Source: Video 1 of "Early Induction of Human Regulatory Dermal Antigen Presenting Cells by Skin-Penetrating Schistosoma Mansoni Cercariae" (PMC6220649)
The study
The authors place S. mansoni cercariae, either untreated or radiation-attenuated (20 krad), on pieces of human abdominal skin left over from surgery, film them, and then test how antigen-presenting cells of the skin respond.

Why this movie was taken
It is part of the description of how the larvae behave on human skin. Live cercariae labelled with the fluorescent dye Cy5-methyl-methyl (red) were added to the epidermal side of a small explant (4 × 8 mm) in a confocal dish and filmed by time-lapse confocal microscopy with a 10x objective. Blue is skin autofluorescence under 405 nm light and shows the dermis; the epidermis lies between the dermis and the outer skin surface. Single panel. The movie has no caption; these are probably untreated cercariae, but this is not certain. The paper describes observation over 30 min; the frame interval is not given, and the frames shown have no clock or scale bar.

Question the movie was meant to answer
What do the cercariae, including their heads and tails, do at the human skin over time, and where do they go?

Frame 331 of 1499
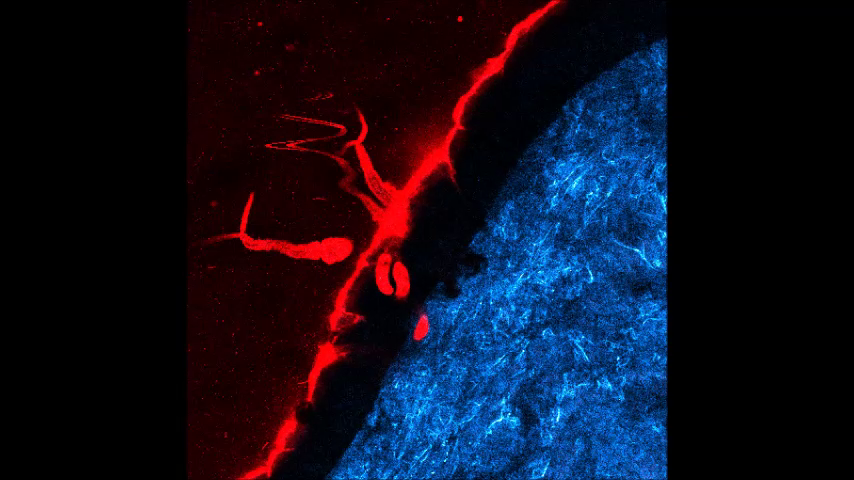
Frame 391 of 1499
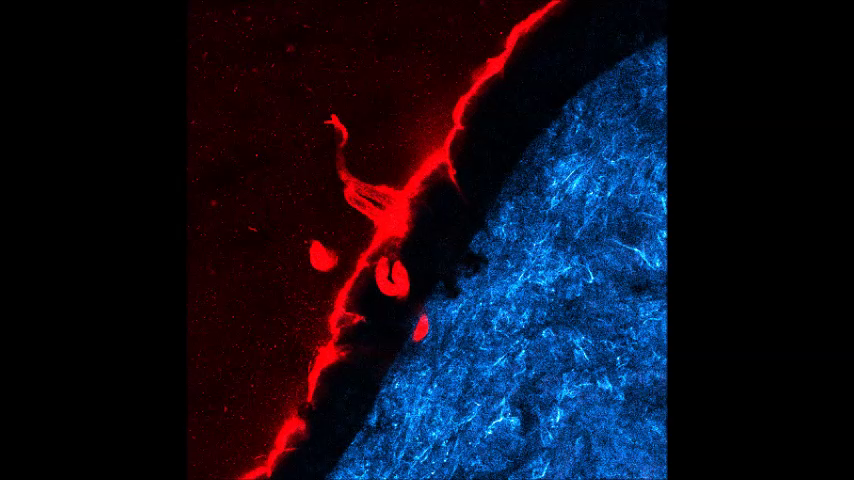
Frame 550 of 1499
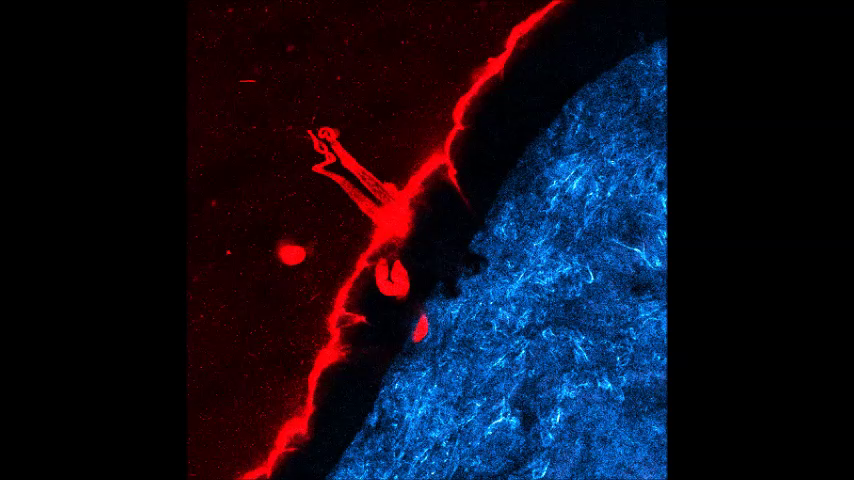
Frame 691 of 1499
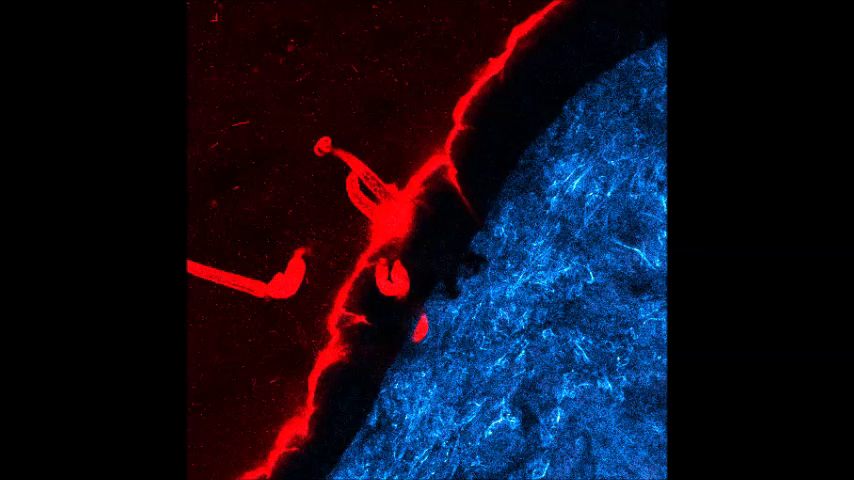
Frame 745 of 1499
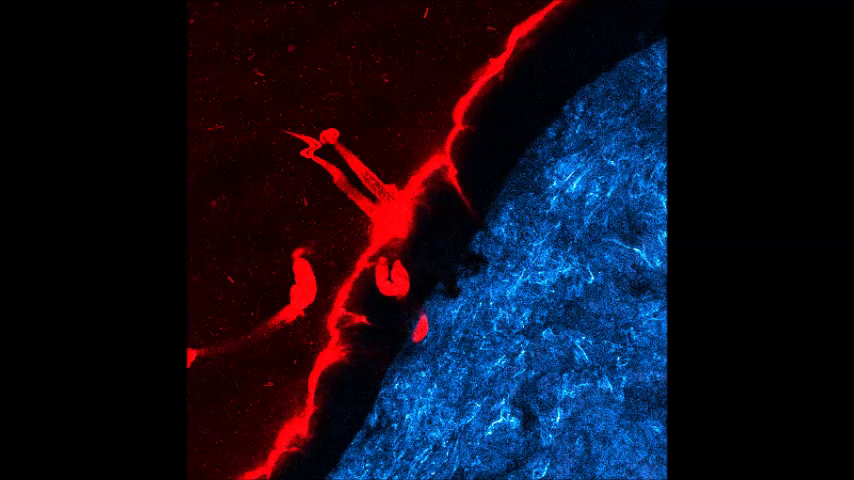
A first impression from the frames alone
Separate larvae slow down in the same period, inside and outside the skin. Seen: until about frame 331 the tails produce fast-beat streaks and the free cercaria swims and changes position. The pair makes its last clear change near frames 341-391. The free cercaria still breaks up in the scan at 427 but by 597-691 holds one place. The anchored tails then mostly bend and coil slowly. Inference: if bodies in skin, probably shed tails and an untouched free larva all slow together, a shared cause in the dish (light dose, dye, cooling, skin-derived chemicals, glycogen depletion) could contribute to the halt, rather than only tissue resistance or normal rest in the epidermis. The first larva stopped earlier, near frame 160, so it need not share this cause.

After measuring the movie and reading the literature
Larvae and tails quieten, but not together
All six parasite parts followed in one film of human skin (three larvae inside, two tails at the surface, one free larva) became quieter, but not in one shared period, and one tail kept bending long after its neighbour was nearly still; the film has no control that could show why.

In this film S. mansoni cercariae enter a human skin explant, two anchored tails stay at the surface and one cercaria remains outside. The first reader proposed that they slow in the same period, so a cause acting across the dish might contribute to the halt in the epidermis.

First, what the film cannot say. There is no low-light, unlabelled, temperature-controlled or skin-free condition, so no cause is tested. And part of the reader's pattern is real: the pair's settling (f436), loss of fast streaks by the free cercaria (f325) and by the tails (f535) fall within 28 scans, about 3 minutes.

With repeated frames removed (200 scans) and drift under 1 px, all six structures become quieter: three bodies, two tails, one free animal. They do not do so together. The first larva had done most of its travel by about f150; the pair crept to rest over about f360-421. Outside, larger movements fade as a long slope rather than a step, and the free animal becomes fully still only from about f1291; for a while it looks still because it is seen end-on. The clearest evidence is the two neighbouring tails. The right one was nearly still by f901-1051, while the left kept bending: it changed more in 89 of 90 scan pairs between f565 and f1237. The right tail then became active again while the left went on quietening. Same water, same field, different course.

Video 2, the only other film and matched to the irradiated row of Figure 2A, also shows bodies settling and tails losing fast beats. Free cercariae still change place late, and one beats fast at f1909. They may have received less light, so this argues against spoiled water or cooling more than against local light damage.

I favour several ordinary declines (about 70%): bodies resting after entry, tails running down, a cercaria passing from swimming to holding one place. A shared influence with different sensitivity in each structure remains possible (about 20%).

The paper reports the halt of bodies within 30 min but, in the passages read, no timing of tails or free larvae; Figure 2A stops at f331. The nearest known result is slowing and twitching after germicidal UV; stop-and-attach behaviour and the limited tail glycogen store are also described. What is left as new is a timing of six structures in one field, which is a caution for reading the halt and not a discovery.

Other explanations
1. A shared dish cause (light, dye, cooling, skin chemicals, energy) that adds to a general run-down with different sensitivity per structure: about 20%, not excluded. For: 6 of 6 decline and three fits cluster within 28 scans; slowing and twitching after 254-285 nm UV is known. Against: the right tail recovers while still imaged.
2. One shared cause that halts all together, as first proposed: about 6%. For: the same clustering. Against: larva 1 is earlier, the left tail keeps its level for about 500 frames after the pair stops, late swimmers in Video 2. That is another dish and treatment, and newcomers may have had less light, so it speaks against spoiled water or cooling more than against local light.
3. Display effects as the full explanation: about 4%. Repeats removed, drift small; end-on view explains part of the free animal's stillness, and the pair and larva 1 share noise with the skin line (r 0.37 and 0.31).

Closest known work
Nearest: PMC8284627 (opened). S. mansoni cercariae after 254-285 nm UV swim less, become lethargic and twitch, and heads keep contracting when tails detach. Same: the manner of slowing. Differs: other wavelength, no skin, not timed per body part.
PMC6220649 (opened): same movie; reports the halt of bodies only.
PMC2632657 (opened): S. mansoni spend about half their time attached in a dish; tail glycogen is called a non-renewable store used up by swimming. Same: stop-and-attach. Differs: 5 min clips, no skin.
PMC9495596 (opened): active and passive states of cercariae, passive state rising with some peptides. Differs: no skin.
PMC8275615 (opened): head and tail biology; no motion timing in the passages read.
PMC2759291 (not opened, abstract only): labelled cercariae, antigen release at skin entry.
Left as new: only a per-structure timing in one field, with two neighbouring tails quietening at different times.

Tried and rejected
Differences over all decoded frames: useless, frames repeat. Line-fragment count: replaced by a streak-pixel measure that picks out visible beat streaks. Larva 1 change point f361: rejected, its centroid settles earlier. Change points f745 and f811 as staggered onsets: dropped, a line fits better. Pooling both tails: hid the difference between them, so they were separated by a fixed line between the shafts; they swap or overlap before about f450 and after about f1380, so the count uses f565-1237. Tails in Video 2 were not separated. Free-animal core jumps between body and thick tail, so medians only. Video 2 bodies fade; after about f1100 the largest upper object is a tail base and was ignored. Video 2 scan interval is unknown. A 9 s interval (30 min/200) was not adopted; Figure 2A gives about 7 s.

